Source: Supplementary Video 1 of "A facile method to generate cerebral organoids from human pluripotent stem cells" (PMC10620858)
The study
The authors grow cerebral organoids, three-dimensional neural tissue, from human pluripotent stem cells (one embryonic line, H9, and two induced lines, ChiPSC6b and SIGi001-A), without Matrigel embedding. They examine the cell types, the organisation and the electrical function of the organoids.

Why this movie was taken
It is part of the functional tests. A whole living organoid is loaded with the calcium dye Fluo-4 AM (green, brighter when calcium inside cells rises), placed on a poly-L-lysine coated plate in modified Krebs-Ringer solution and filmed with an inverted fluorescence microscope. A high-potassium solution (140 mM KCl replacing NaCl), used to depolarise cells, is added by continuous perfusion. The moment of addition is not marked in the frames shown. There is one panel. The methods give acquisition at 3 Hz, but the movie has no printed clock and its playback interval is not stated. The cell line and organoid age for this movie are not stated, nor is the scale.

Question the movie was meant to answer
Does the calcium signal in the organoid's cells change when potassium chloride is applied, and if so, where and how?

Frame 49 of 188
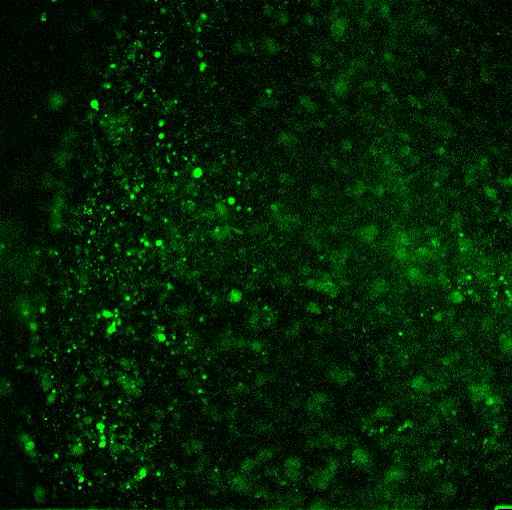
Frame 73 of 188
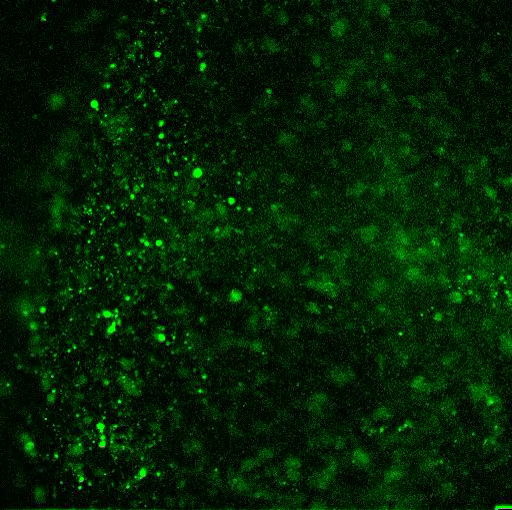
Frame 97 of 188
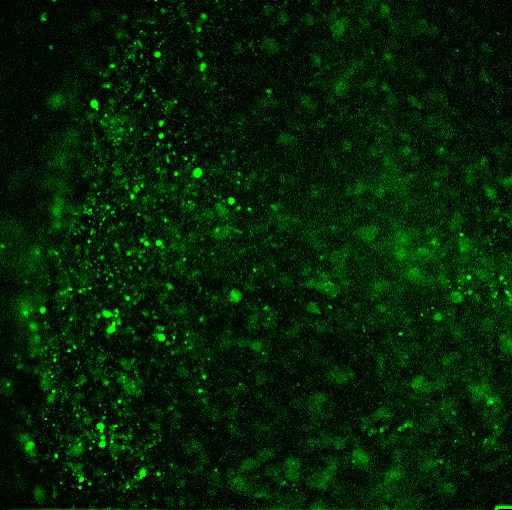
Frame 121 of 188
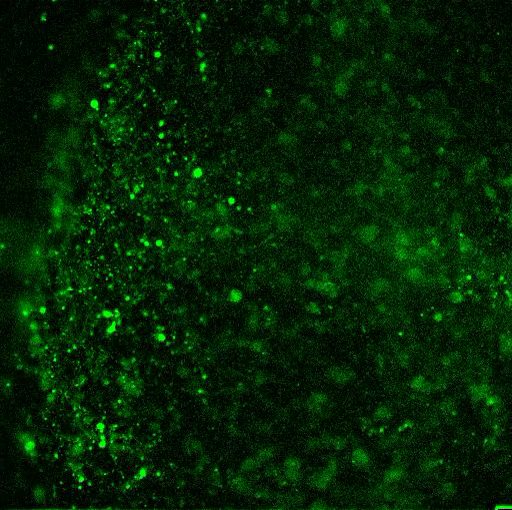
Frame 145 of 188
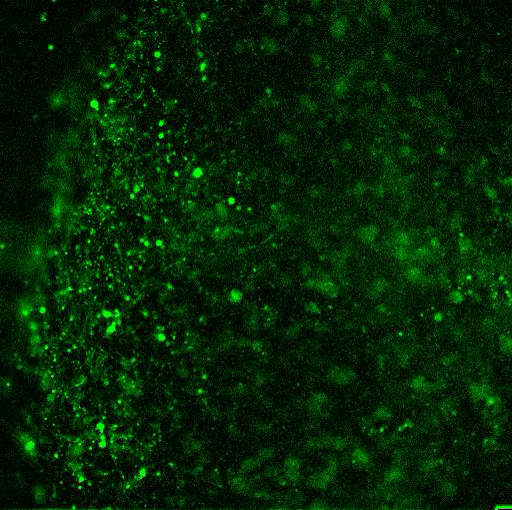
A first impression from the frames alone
Slow calcium front moves inward while the rim starts to decline. Seen: the zone just inside the edge passes 5% gain near frame 41, tissue several cell bodies deeper near frame 70, and deeper tissue near frames 93-103. The rim peaks near frame 153 and loses about a quarter of its gain while deeper tissue still climbs. Inference: potassium diffusing from the bath, with channel inactivation and extrusion at the rim, would give this order. A relayed glial wave or a self-propagating depolarisation fed by potassium released from cells would also travel inward. Scattered light may inflate the weakest deep gains.

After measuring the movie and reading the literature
Calcium rise reaches organoid edge before interior
In one film of one brain organoid given potassium solution, calcium rises first at the outer rim and on average later and more gradually further in, and the rim begins to fade while tissue further in is on average still brightening; this fits potassium soaking in, but the film cannot prove the cause.

Limits first: one movie of one organoid, with no scale, clock, addition mark, vehicle exchange or blocker. The order of the calcium rise can be tested; its cause cannot.

The order is real. Averaged bands pass 5% gain at frame 40 in the outer 60 px, 72 at 100-140 px and 99-102 at 140-200 px; normalised half-rise moves from 91 to about 131. It is earlier at the edge in 4 of 4 strips. Across 199 haze-subtracted sites, depth correlates with half-rise (rho 0.38), and the result stands with three other definitions of depth and after controlling amplitude or baseline. A shared time course with real noise does not produce it. Only 1 of 28 near-rim sites is later than the typical site at 100-200 px.

It is a blurred gradient, not a sharp front. Quarter-rise is ordered in only 3 of 4 strips, one strip is not significant for half-rise, and 9 of 84 deeper sites are earlier than the typical rim site.

The rim declines: band gain falls 28% at 0-20 px and 18% at 20-40 px. At single sites, 14 of 28 within 40 px lose over 15%, against 12 of 110 at 80-200 px, of which 60 still peak at the end. Mostly steady bright particles and drift of at most 0.2 px argue against bleaching or movement, though some particles broaden.

I favour gradual arrival of potassium from the bath, at about 0.65, from prior knowledge, continuous perfusion and rises that are later and broader inward and weaker beyond 60 px. The kinetics do not prove diffusion. A diffusion kernel beats a rigid delay in 12 of 12 bootstraps, but a broadening delay beats diffusion in 12 of 12, and lags flatten with depth more than simulated diffusion predicts. A fading relay, slower cell types inward, or a mechanical perfusion response remain possible. Inactivation or extrusion at the rim is untested.

The source paper plots staggered, sometimes declining KCl traces in Figure 5l and a small KCl trace in Figure 1, without positions. It cites the video for connections and a synchronized network. Edge-first recruitment would not need a network, so the video alone is weak support for that reading. Known work covers potassium diffusion and spreading depolarisation in slices and diffusion as a confound in organoid dosing. What is new is only the depth map of an expected kind of response.

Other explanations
1. Relayed glial wave or self-propagating depolarisation as main cause, about 0.10. Against: no sharp front, fastest 10-frame step is a median 24% of the total; gain fades beyond 60 px, whereas a simulated lossless wave does not. For: delay plus broadening fits best, so a fading relay is not excluded.
2. Depth-dependent cell type, dye load or focal plane giving slower responders inward, about 0.15. For: puncta and neurites at left, blurred cell bodies at right; wide timing spread at one depth. Against: 4 of 4 strips ordered; order survives control for baseline brightness and amplitude. Not testable further here.
3. Scattered rim light alone, about 0.03. Against: rim scaling explains 0.60-0.80 of variance at 70-190 px, 0.86-0.97 with a lag; lag persists after haze subtraction. May inflate weak gains beyond 200 px.
4. Focus change, swelling, movement or mechanical response to perfusion, about 0.07. For: some particles broaden; no vehicle control. Against: drift at most 0.2 px, most particles steady.

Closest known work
Nearest opened: PMC10620858 (source): same experiment, staggered traces and some declines plotted. Left as new: position of those delays relative to the edge, in one movie.
PMC9410770 (opened): simulated slice with potassium diffusion, bath exchange and spreading depolarisation at 2-4 mm/min from a high-K bolus; same physics, but self-propagating and outward from the bolus.
PMC13684796 (opened): pipette delivery to brain organoids confounded by diffusion and convection; electrically evoked spreading calcium wavefronts; not bath KCl.
PMC7711227 (opened): review; elevated KCl raises calcium chronically and can inactivate voltage-sensitive channels; no inward front.
PMC13770044 (opened): Fluo-4 neural-like spheroids given KCl rise fast and recover gradually; one trace per spheroid.
PMC8988149 (opened): islet slices; considers diffusion time to islet centre and finds no support from islet size.
PMC11537337 (opened): no inward front in passages read.
PMC7393358 (not opened): KCl-induced spreading waves in vivo.
Nine earlier and later searches returned no mapped inward KCl calcium front in an organoid; this is limited to titles and abstracts.

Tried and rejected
Scaled rim trace alone: rejected. Shared time course plus noise: rejected. Depth order as a product of a response-defined edge, amplitude or baseline brightness: rejected. My own earlier claim that the kinetics favour diffusion over constant speed: withdrawn, since it fails once the delay may broaden. Distance-squared lag: worse than linear (1.11 vs 0.79 raw), but simulated diffusion behind a bath ramp also gives near-linear lags, so that test does not discriminate here. Arrival times beyond about 200 px: too weak to date.

